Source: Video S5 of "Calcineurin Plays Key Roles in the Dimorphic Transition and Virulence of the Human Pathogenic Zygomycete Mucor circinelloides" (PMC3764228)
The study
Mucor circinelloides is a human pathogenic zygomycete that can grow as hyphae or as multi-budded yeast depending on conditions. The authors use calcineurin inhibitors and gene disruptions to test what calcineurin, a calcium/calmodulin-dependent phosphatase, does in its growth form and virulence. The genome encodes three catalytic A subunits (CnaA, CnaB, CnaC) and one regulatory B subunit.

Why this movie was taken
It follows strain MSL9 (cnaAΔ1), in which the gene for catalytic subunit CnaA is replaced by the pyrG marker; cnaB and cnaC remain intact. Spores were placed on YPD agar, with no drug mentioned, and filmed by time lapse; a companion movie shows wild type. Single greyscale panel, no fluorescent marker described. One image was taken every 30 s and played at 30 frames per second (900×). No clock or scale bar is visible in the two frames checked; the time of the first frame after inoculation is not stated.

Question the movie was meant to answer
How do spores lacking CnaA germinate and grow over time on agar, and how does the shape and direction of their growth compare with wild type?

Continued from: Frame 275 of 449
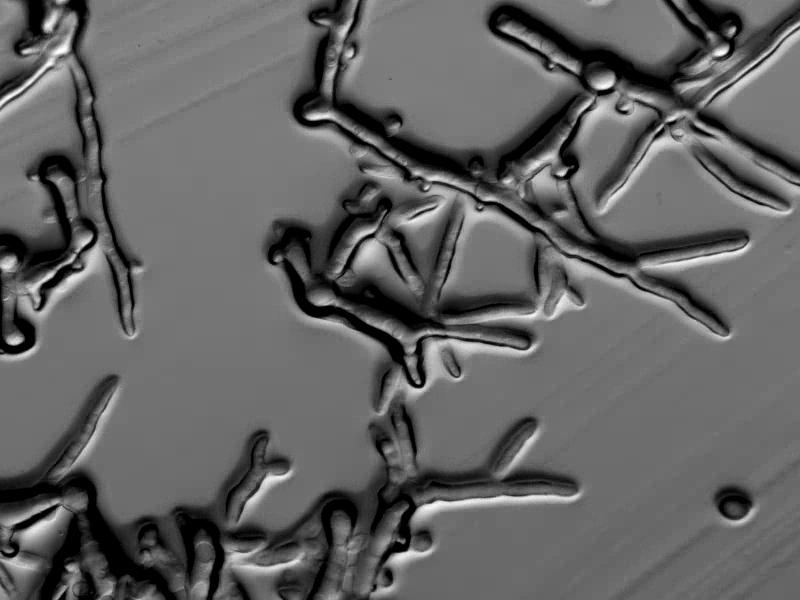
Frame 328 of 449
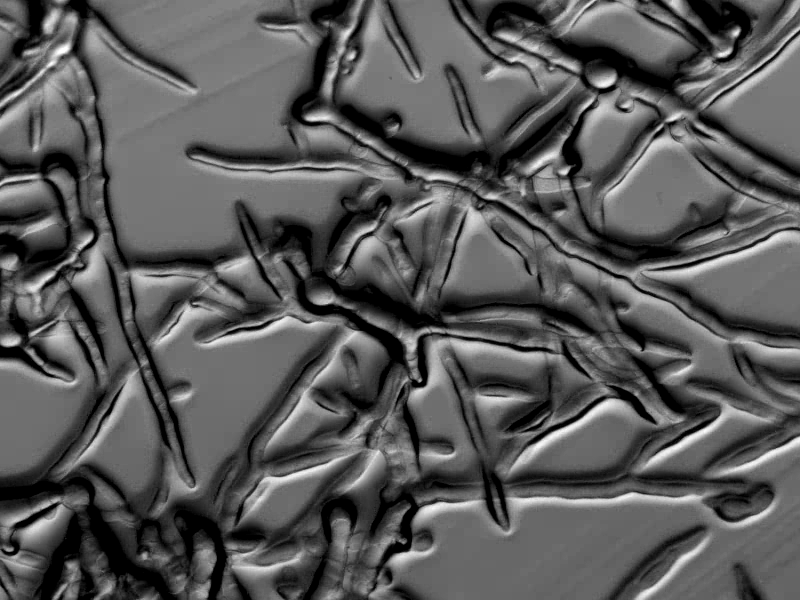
The mutant germlings are becoming a crossing hyphal network, because each tip keeps extending while new tips open behind or beside it. The hypha leaving the crowded group forks about halfway through these 26.5 minutes, and its forward daughter holds the parent's pace until it reaches the tiniest spore. One daughter of the first germling's split tip sprouts a side branch close behind its apex before leaving view. Secretory supply is therefore probably growing with the mycelium.

Branches also open farther back: a small knob under two spore diameters behind a neighbouring long hypha's apex becomes a branch that splits again, and pointed hyphae emerge around the central spore's knobbed tube. One blurred tip beside the first germling's hypha lengthens backward to about five spore diameters, making a branch likelier, though its origin is hidden.

The tiniest spore at last polarises: a corner on the side facing away from that hypha draws out into a short process before the hypha arrives, so contact did not trigger it. It too had first swelled to nearly the width at which the other small spores germinated.

Where tips converge, some bend alongside others, probably deflected by contact; fusion cannot be judged. Without CnaA, growth remains hyphal, with no budding yeast evident.

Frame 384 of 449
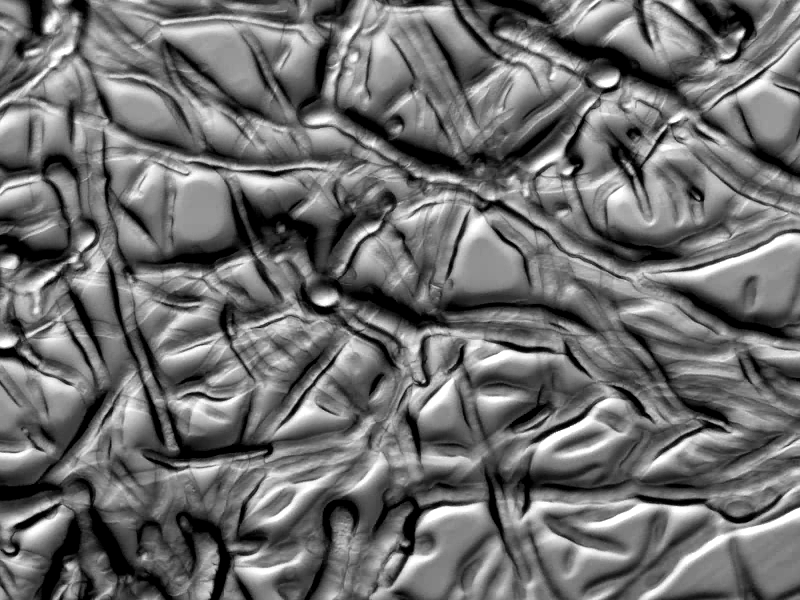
The mutant mycelium is now filling in the space between its older hyphae. A side knob on a long hypha lengthens and forks within about 5 minutes, and in about another 5 its daughters meet neighbouring hyphae. Within the first 7 minutes, short blunt tips also appear in gaps that were empty, and more follow. Branching probably therefore adds apices throughout the colony, which in an invasive fungus would improve access to nutrients.

The long tips keep their pace, gaining roughly one large-spore diameter per 5 minutes until they leave view or reach others, while the old blunt tubes stay nearly static. Secretion probably still serves only selected apices.

One sharply focused hypha emerges among the crowded ones about 11 minutes in, extends about three diameters and passes a long hypha, slowing slightly at most. It probably climbs over it, favouring crossing over fusion. Hyphae also run side by side in bundles. No budding is evident, so losing CnaA still leaves dense hyphal growth; wild type also fills its field in the companion movie, so density alone does not mark the mutant.

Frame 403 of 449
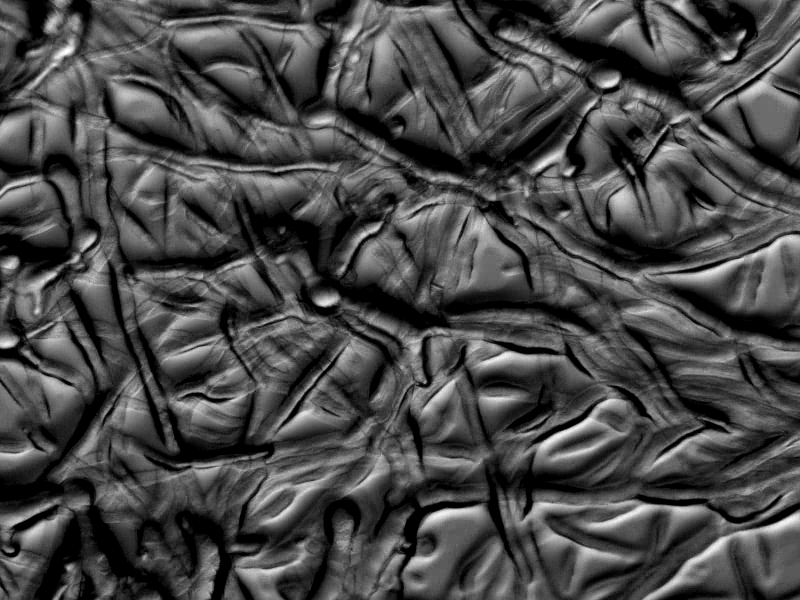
The mutant mycelium is closing its remaining gaps with short new hyphae, while the older framework hardly moves. In the open patch up and to one side of the central spore, one small tip appears at the edge within about 1.5 minutes. Several short, pointed tips follow by 4.5 minutes, and oblique hyphae cross much of the patch by 6.5 minutes. Over the whole 9.5 minutes, a peg in another gap lengthens and gains a neighbour, and small knobs appear in two more.

Each new tip probably has its own focused secretion, supplied by the mature hyphae around it. Their bases are hidden, however: some may be branches from the gap's edge, others hyphae rising from the agar or passing beneath, so I should not have counted every new tip as a branch.

The old blunt tubes remain nearly static. Without CnaA, new growth sites still become hyphae, not evident buds. Gap filling of this kind also happens late in the companion wild-type movie, so it is probably ordinary colony growth rather than a mutant trait.

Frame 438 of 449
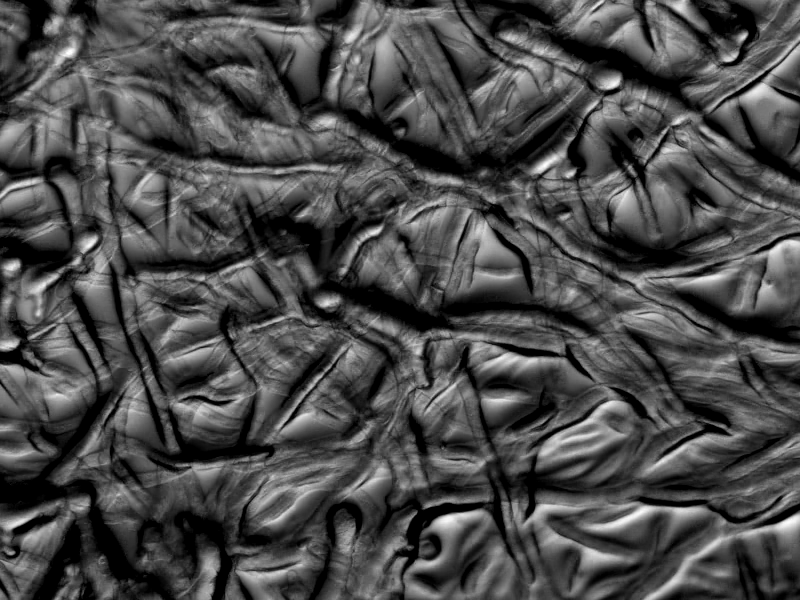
Within the view, the mutant mycelium is now thickening into a mat. In the domed gap between the central hyphae, the small tip at its edge lengthens inward over about 3 minutes into a ridge that crosses most of the gap. The smooth patch beside a rounded knob among the crowded tubes becomes furrowed over roughly 6 to 9 minutes. Later change there is mostly sharpening, whereas the gaps in the upper left keep filling with fine, overlapping hyphae to the end of these 17.5 minutes.

Many of the new ridges are smooth and lack a clear apex. They probably mark hyphae pushing up beneath a shared surface of agar or liquid film, so my last note was too confident in counting such ridges directly as hyphae. The domed gap's ridge supports this, because its leading end advances about as fast as an exposed tip, or faster. The thick framework and old blunt tubes barely move, consistent with wall growth remaining local. No budding is evident without CnaA, but crowding now hides tip shape and branch origins, making this stage poor for comparing directionality with wild type.

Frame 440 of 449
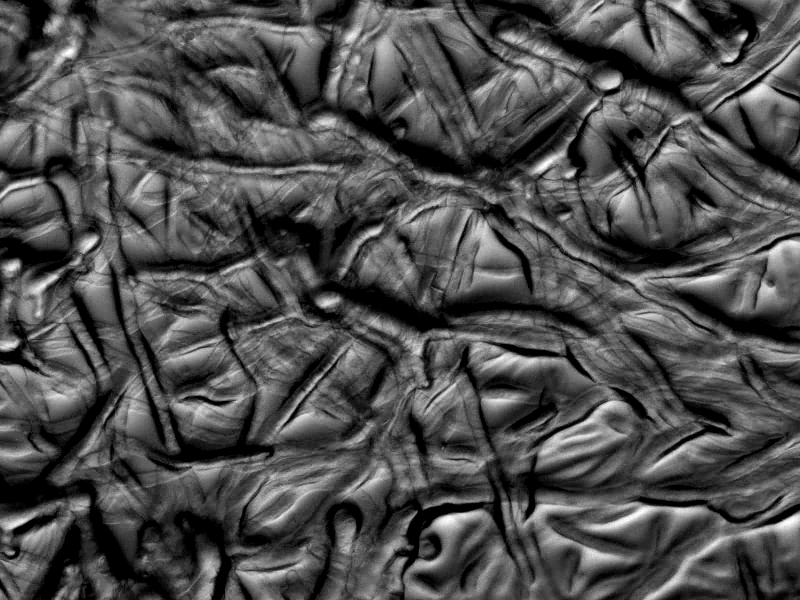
The mutant mycelium stays almost unchanged in this minute, but at least one new tip breaks the surface. In the smooth triangular gap beside the domed one, a speck barely visible at the start swells into a small, distinct knob, and faint relief deepens in another smooth gap. The thick hyphae, the old blunt tubes and the ridges crossing the central domed gap all keep their positions, and the fine, overlapping hyphae in the crowded region gain no clear length.

Growth has therefore not stopped. Earlier, a fast, exposed apex moved by roughly a seventh of a large-spore diameter in a minute, but here few apices are exposed, and those still extending may be buried, out of focus or beyond the view. The stillness of the older walls fits extension confined to tips, with mature wall probably too stiff to yield. The colony's margin lies outside the view, so outward spread cannot be judged.

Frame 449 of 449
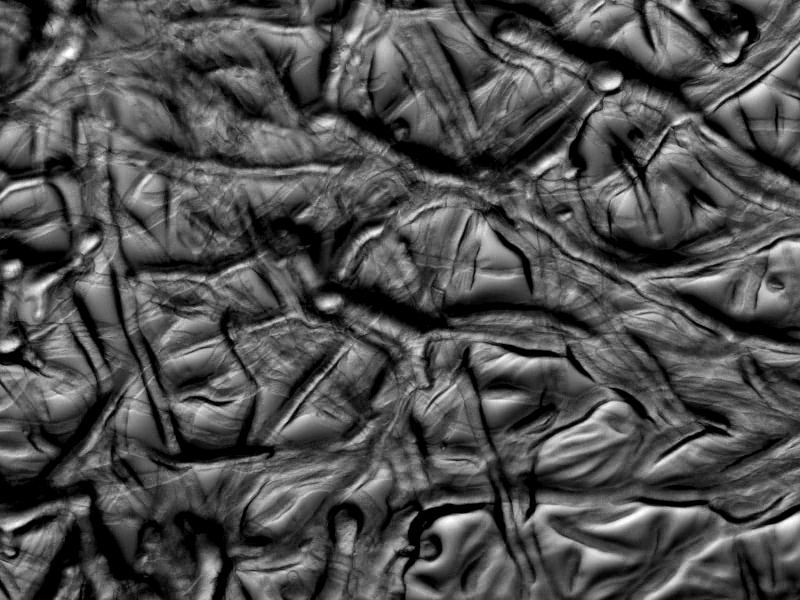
The mutant mycelium is still growing, but only at a few small sites within an otherwise fixed framework. In the smooth triangular gap to the right of the central domed one, the tiny knob enlarges steadily over 4.5 minutes to roughly twice its width. In another smooth gap near the upper right, a fine ridge comes to cross an existing one within about 2.5 minutes, then sharpens.

The knob is probably a hyphal apex pushing up from below, seen nearly end-on, which would explain why it widens without becoming a tube; a short side branch is also possible, and its base is hidden. The ridge may mark a hypha passing under the surface film. Both support the idea that active tips are buried.

Thick hyphae and old blunt tubes keep their places. To the end, growth without CnaA remains hyphal with no clear budding, unlike the clustered round buds of the companion mutant lacking the regulatory subunit. CnaB or CnaC therefore probably supplies the calcineurin activity that hyphal growth needs. Wild type reaches a similarly crowded stage, so only the earlier tip splitting remains a candidate effect of losing CnaA.

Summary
A Mucor spore swells by water uptake and wall growth over its whole surface, then focuses secretion at chosen sites so that turgor drives out tubes. Times here run from the first frame. The spores lacking CnaA swelled evenly at first; one touching a neighbour elongated by about 20 min and the first large one bulged at about 26 min. By 39 min that bulge had become two diverging germ tubes, and by 68 min most large spores had one to three tubes. Between about 87 and 99 min many blunt tips flattened, split or made knobs, while one germling kept a tapered, fast tip. That tip also split at about 121 min, and by 137 min both daughters had extended at or slightly above the parent's pace. Clustered lobes drew out into radiating hyphae over the same period. The tiniest spore polarised last, from about 140 min. By 164 min the germlings formed a crossing network, and from then to 224 min new tips and ridges filled the gaps. Older walls stayed nearly fixed throughout, as expected if growth is confined to tips. Vesicles and calcineurin activity were not visible.

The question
Spores lacking CnaA germinate by swelling, then grow as tubular, branching hyphae, with no clear budding (frames 57, 79, 137 and 328). The companion mutant lacking the regulatory subunit makes only clustered buds, so CnaB or CnaC probably supplies the calcineurin activity that hyphal growth needs. Germ tubes emerge with no common direction, but wild-type spores also make several diverging tubes. The clearest difference is at the tip. Many mutant tubes become blunt, knobbed or forked and spread growth among several fronts (190–235), and a fast tip also splits (240–244), whereas wild-type primary tubes of similar relative length keep one tip, curve, and branch mainly from the side. This fits a loss of sustained single-direction growth, but rests on one movie per strain with different contrast and no stated scale. Some mutant tips also extend fairly straight (235, 275). From about frame 403 crowding prevents comparison; wild type becomes equally dense.

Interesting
1. Starting widths differed more than threefold, yet most isolated spores polarised only after reaching widths within about 1.6-fold of one another, so the smallest swelled longest. Wild-type small sporangiospores likewise swell to the size of large ones before making germ tubes (PMC3116813). A size threshold may gate polarity and would not need CnaA. I am fairly sure of the trend, from few spores. Loss of CnaA is reported to enlarge spores (PMC6936849), so compare size-sorted mutant and wild-type spores.

2. The three-tube spore's rounded, thick tube nearly stopped by about 108 min and stayed static, while its sister tubes went on to make hyphae. Some wild-type germ tubes also stop while branches take over, so arrest is probably normal redirection of secretion. The arrest is clear, the cause a guess. Image labelled vesicles or actin, and ablate active sister tips to see whether the tube resumes.

3. Tips repeatedly flattened and split, yet split lobes could refocus, and one fast tip's daughters each kept at least the parent's pace. CnaA may stabilise the apex, or growing secretory supply may exceed one tip's capacity. The splitting is certain; its link to CnaA is supported by the wild-type movie but not proven. Count splits in wild type, mutant and cnaA-complemented strains, with calcium and vesicle reporters.

